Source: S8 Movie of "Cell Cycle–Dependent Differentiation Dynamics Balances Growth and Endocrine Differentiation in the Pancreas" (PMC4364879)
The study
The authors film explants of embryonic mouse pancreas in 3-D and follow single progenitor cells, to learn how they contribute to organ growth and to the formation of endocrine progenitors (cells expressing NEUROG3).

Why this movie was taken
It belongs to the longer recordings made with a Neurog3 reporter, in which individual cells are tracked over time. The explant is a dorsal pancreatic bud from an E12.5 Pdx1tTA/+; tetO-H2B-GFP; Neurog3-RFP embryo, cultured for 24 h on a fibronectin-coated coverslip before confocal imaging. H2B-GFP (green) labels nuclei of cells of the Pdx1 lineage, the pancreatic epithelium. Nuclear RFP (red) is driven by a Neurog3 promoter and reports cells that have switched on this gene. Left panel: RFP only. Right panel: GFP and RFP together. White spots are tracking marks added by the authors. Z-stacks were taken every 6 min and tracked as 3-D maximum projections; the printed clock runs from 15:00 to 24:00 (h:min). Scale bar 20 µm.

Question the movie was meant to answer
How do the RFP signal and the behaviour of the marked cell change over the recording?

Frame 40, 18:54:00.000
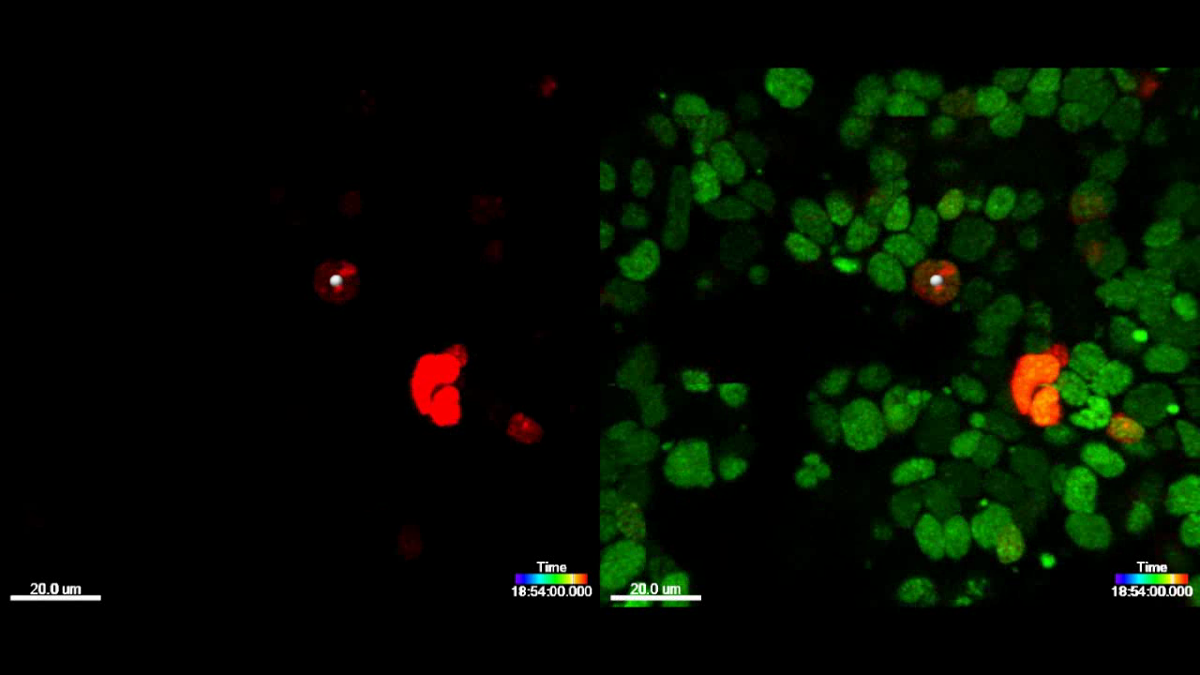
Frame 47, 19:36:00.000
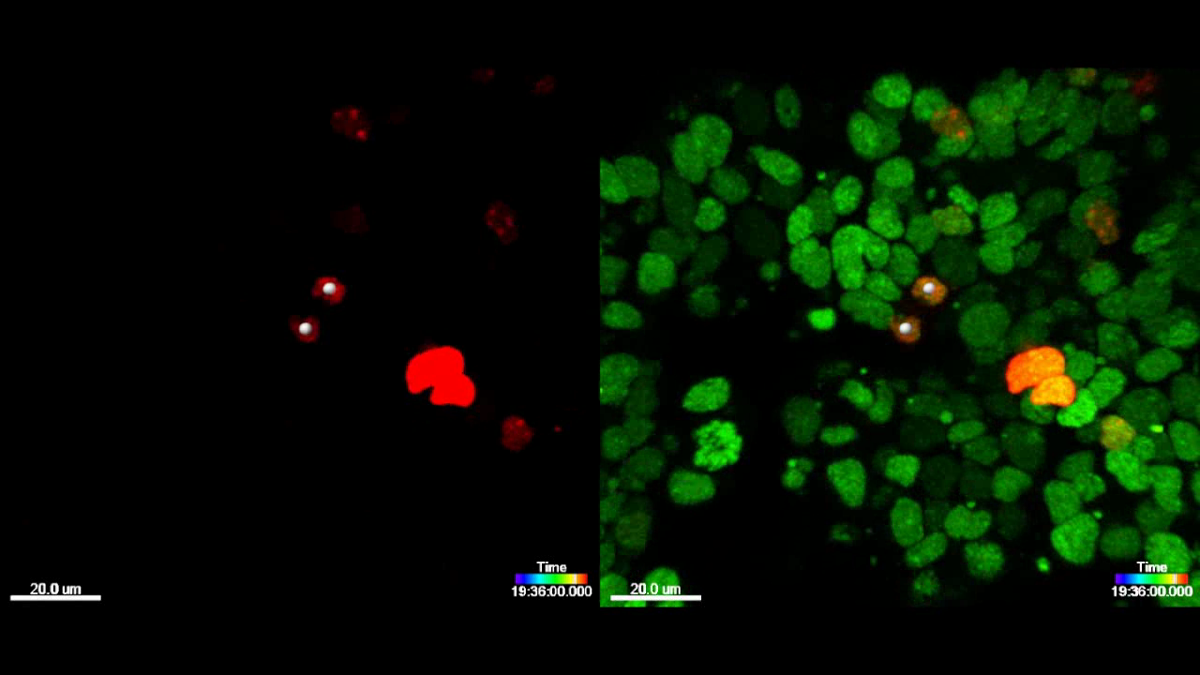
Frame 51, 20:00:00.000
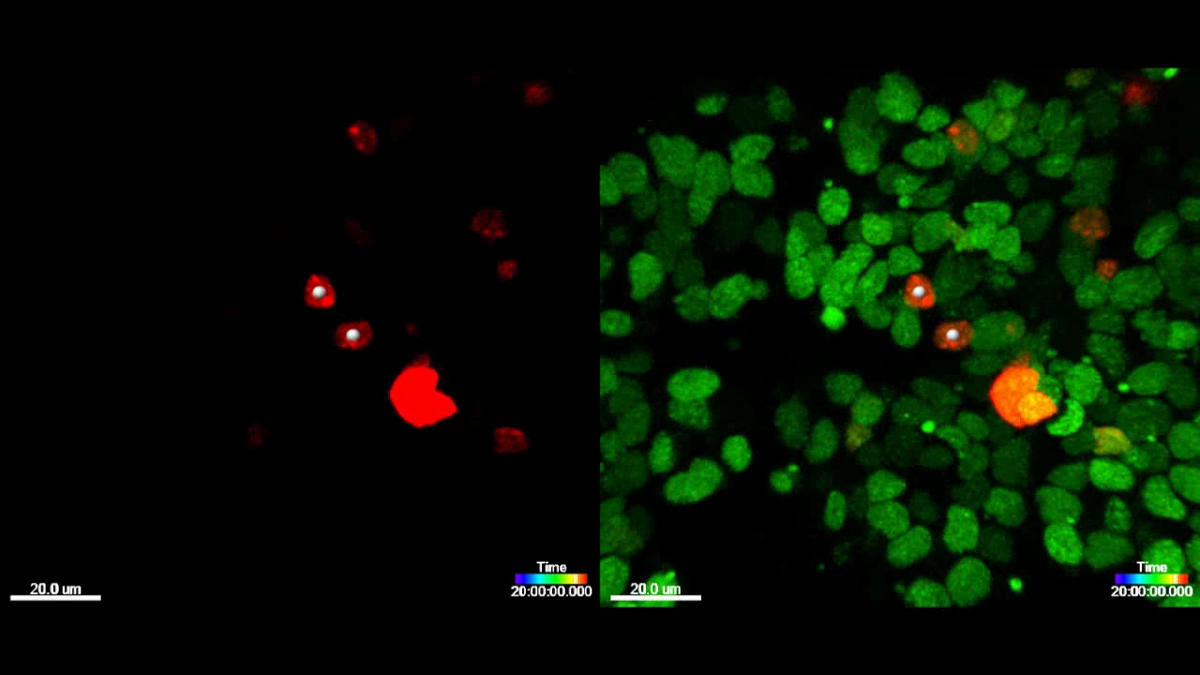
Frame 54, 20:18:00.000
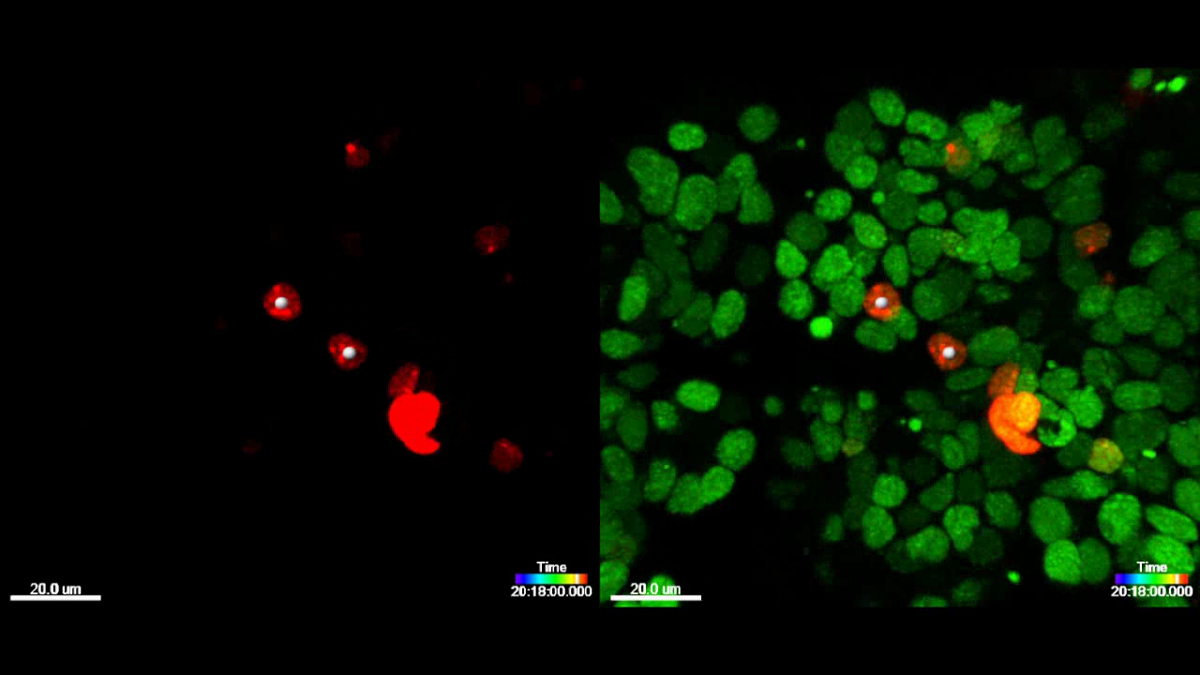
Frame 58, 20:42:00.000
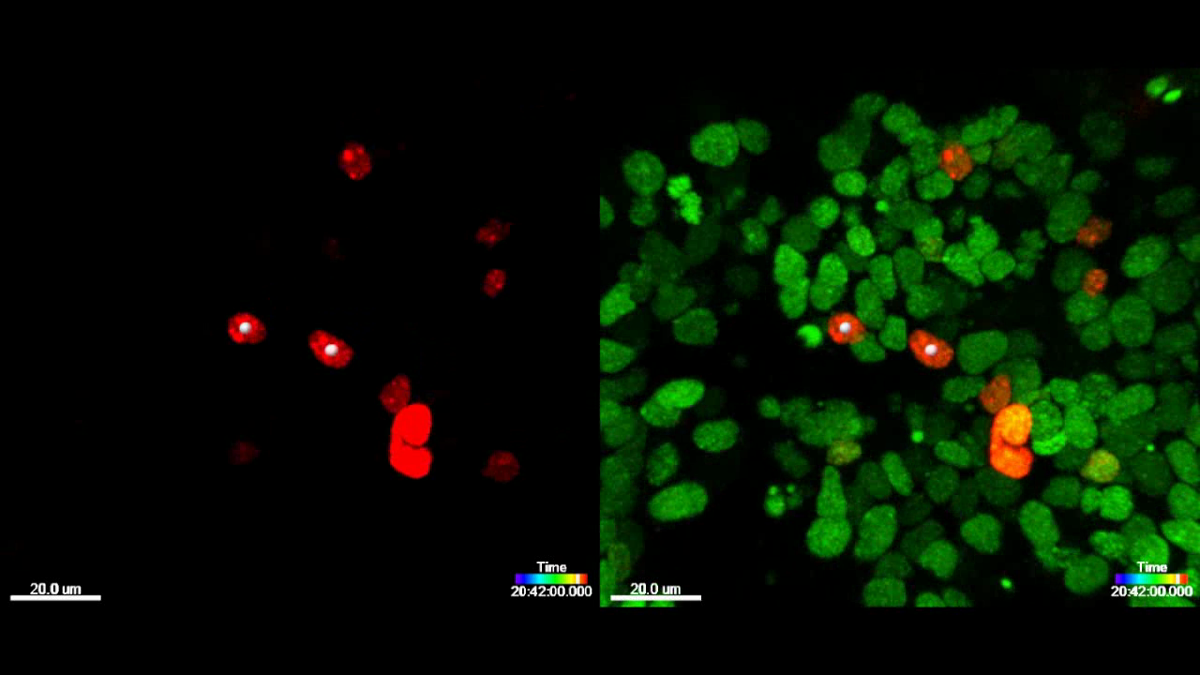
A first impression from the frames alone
Neurog3 reporter climbs faster after mitosis than before it, in both sisters together. Seen: the mother's RFP emerges faintly from about 16:45 and is still modest at 18:54. After anaphase (19:30) and the return of RFP to the nuclei, both daughters roughly double between 20:00 and 21:36 at nearly constant H2B-GFP, and they reach display saturation by about 21:54. Established: nuclear re-import can explain a quick recovery just after mitosis but not a rise lasting two hours, and smaller nuclei concentrate the same protein only once. Established from other work: CDK phosphorylation and cell-cycle length influence NEUROG3 stability and endocrine commitment. Inference: passing through mitosis into G1 may move the promoter from a low to a high state, inherited equally by both daughters. Slow RFP maturation of transcripts made before division, and the imaging jump at 18:30, are the main alternatives.

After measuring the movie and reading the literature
Division does not clearly speed a reporter's rise
One pancreas cell that divided just after switching on its Neurog3 reporter gave two daughters that kept brightening, but a faster pace after division appears only in some measurements, and in three of five comparison cells with no division during the rise the reporter speeded up at least as much.

What could not be settled comes first. Only one lineage can be measured here, of three RFP+ divisions the paper counts; raw z-stacks and a fast transcription reporter are unavailable. Two tests went against a constant rate: onset-matched windows give a ratio of 1.79 (1.04-3.07) for the two daughters together, and decoding the display as gamma 2.2 gives 2.4-2.8.

What is seen: a progenitor in a mouse pancreas bud switches on a nuclear red Neurog3 reporter, disperses it in mitosis at 19:18-19:24, separates at 19:30, and 2 of 2 daughters recover nuclear red and go on brightening, 1.4- to 2.0-fold between 20:00 and 21:36.

What is not established: that mitosis speeds this up. On a linear scale, summed red rises at 128±16 per hour in the mother and 118±15 to 167±17 in the daughters together, and 6 of 6 bootstrap intervals include no change. In relative terms the climb slows. The contrast by eye owes much to optics: at 18:30 the imaging changes and the mother's signal jumps from 2.8 to 42 in one frame, with further green steps at 18:48 and 19:12.

Nor is acceleration specific to division. Of five comparison cells with no division during their rise, three (two neighbours and the second S7 daughter, the latter read by hand) accelerate at least as much as the marked lineage, with ratios of 5.1, 5.3 and about 1.8; two do not, at 1.2 and 0.92. The S7 sisters had divided many hours earlier, yet climb at up to 137 and 101 per hour each. The neighbours' earlier history is unknown.

The source paper offers the ordinary explanation. Its normalised traces (n = 6) collapse on one pulse with a slow foot and a steep rise, and RFP lags a Neurog3-EYFP reporter by 4.7±1.1 h. By inference, red gained at 20:00-21:36 largely reports activation begun before the division. The authors interpret this cell as primed and finishing its last cycle, and report synchronous sister onsets. They do not compare rates across mitosis.

CDK control of Ngn3 concerns the protein rather than this promoter reporter; mitotic-exit transcription spikes last at most about an hour. Verdict: the brightening of this one sister pair is real; a rate change caused by mitosis is untested, not supported, and not excluded.

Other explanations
(a) Mitosis or G1 entry raises promoter output. For: onset-matched ratio 1.79 (1.04-3.07), and 2.4-2.8 if gamma encoded. Against: 3 of 5 cells without a division during the rise accelerate as much; no per-daughter gain on the linear scale; reporter delay. About 10%.
(b) Imaging and gain steps alone. For: proven at frames 36, 39 and 43. Against: the rise continues over frames 49-70 with mean green steady near 41. About 10% as sole cause; near certain as contributor to the apparent contrast.
(c) Nuclear re-import and smaller nuclei alone. Seen at frames 44-49; cannot give two hours of rise. About 5%.

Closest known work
Nearest opened: PMC4364879 (source, passages): same cell, stereotyped reporter rise, lag and sister synchrony. Left as new: only the numerical comparison of slope before and after one mitosis, which is inconclusive. PMC5425251 (passages opened): CDKs phosphorylate Ngn3, with slower migration still in mitotic extract, and a phosphomutant is more stable; that concerns the protein, not this promoter reporter. PMC5626720 (passages opened): transcription spikes at mitotic exit lasting at most about an hour; here a two-hour protein rise. PMC9157305 and PMC7328517: abstracts in a search list only.

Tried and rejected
Blob tracking also caught scale and colour bars and merged touching daughters; only tracks 9, 11 and 19 were used after viewing. First S7 trace locked on printed text and was discarded, redone. Automatic onset for the S7 second daughter was triggered by a brief signal at 18:30-19:06, giving a meaningless negative ratio; I suspected swapped identities, and position linking showed no swap, so its ratio is a hand reading from a check. In a check the 'gam' lines for the marked cell and tracks repeat linear data; gamma values are from a check, where decoding raises ratios in the controls too (13.6, 2.4, 12.4, 1.5). Volume weighting: 6.0±0.7 before, 4.0±0.7 to 6.6±0.6 after. S6: one daughter, rises over many hours. My first report said neighbours' best slopes (149-200/h) 'equal or exceed the two marked daughters together'; that ignored the pair's 258/h at nuclear return and is withdrawn. Several searches returned an unrelated list.

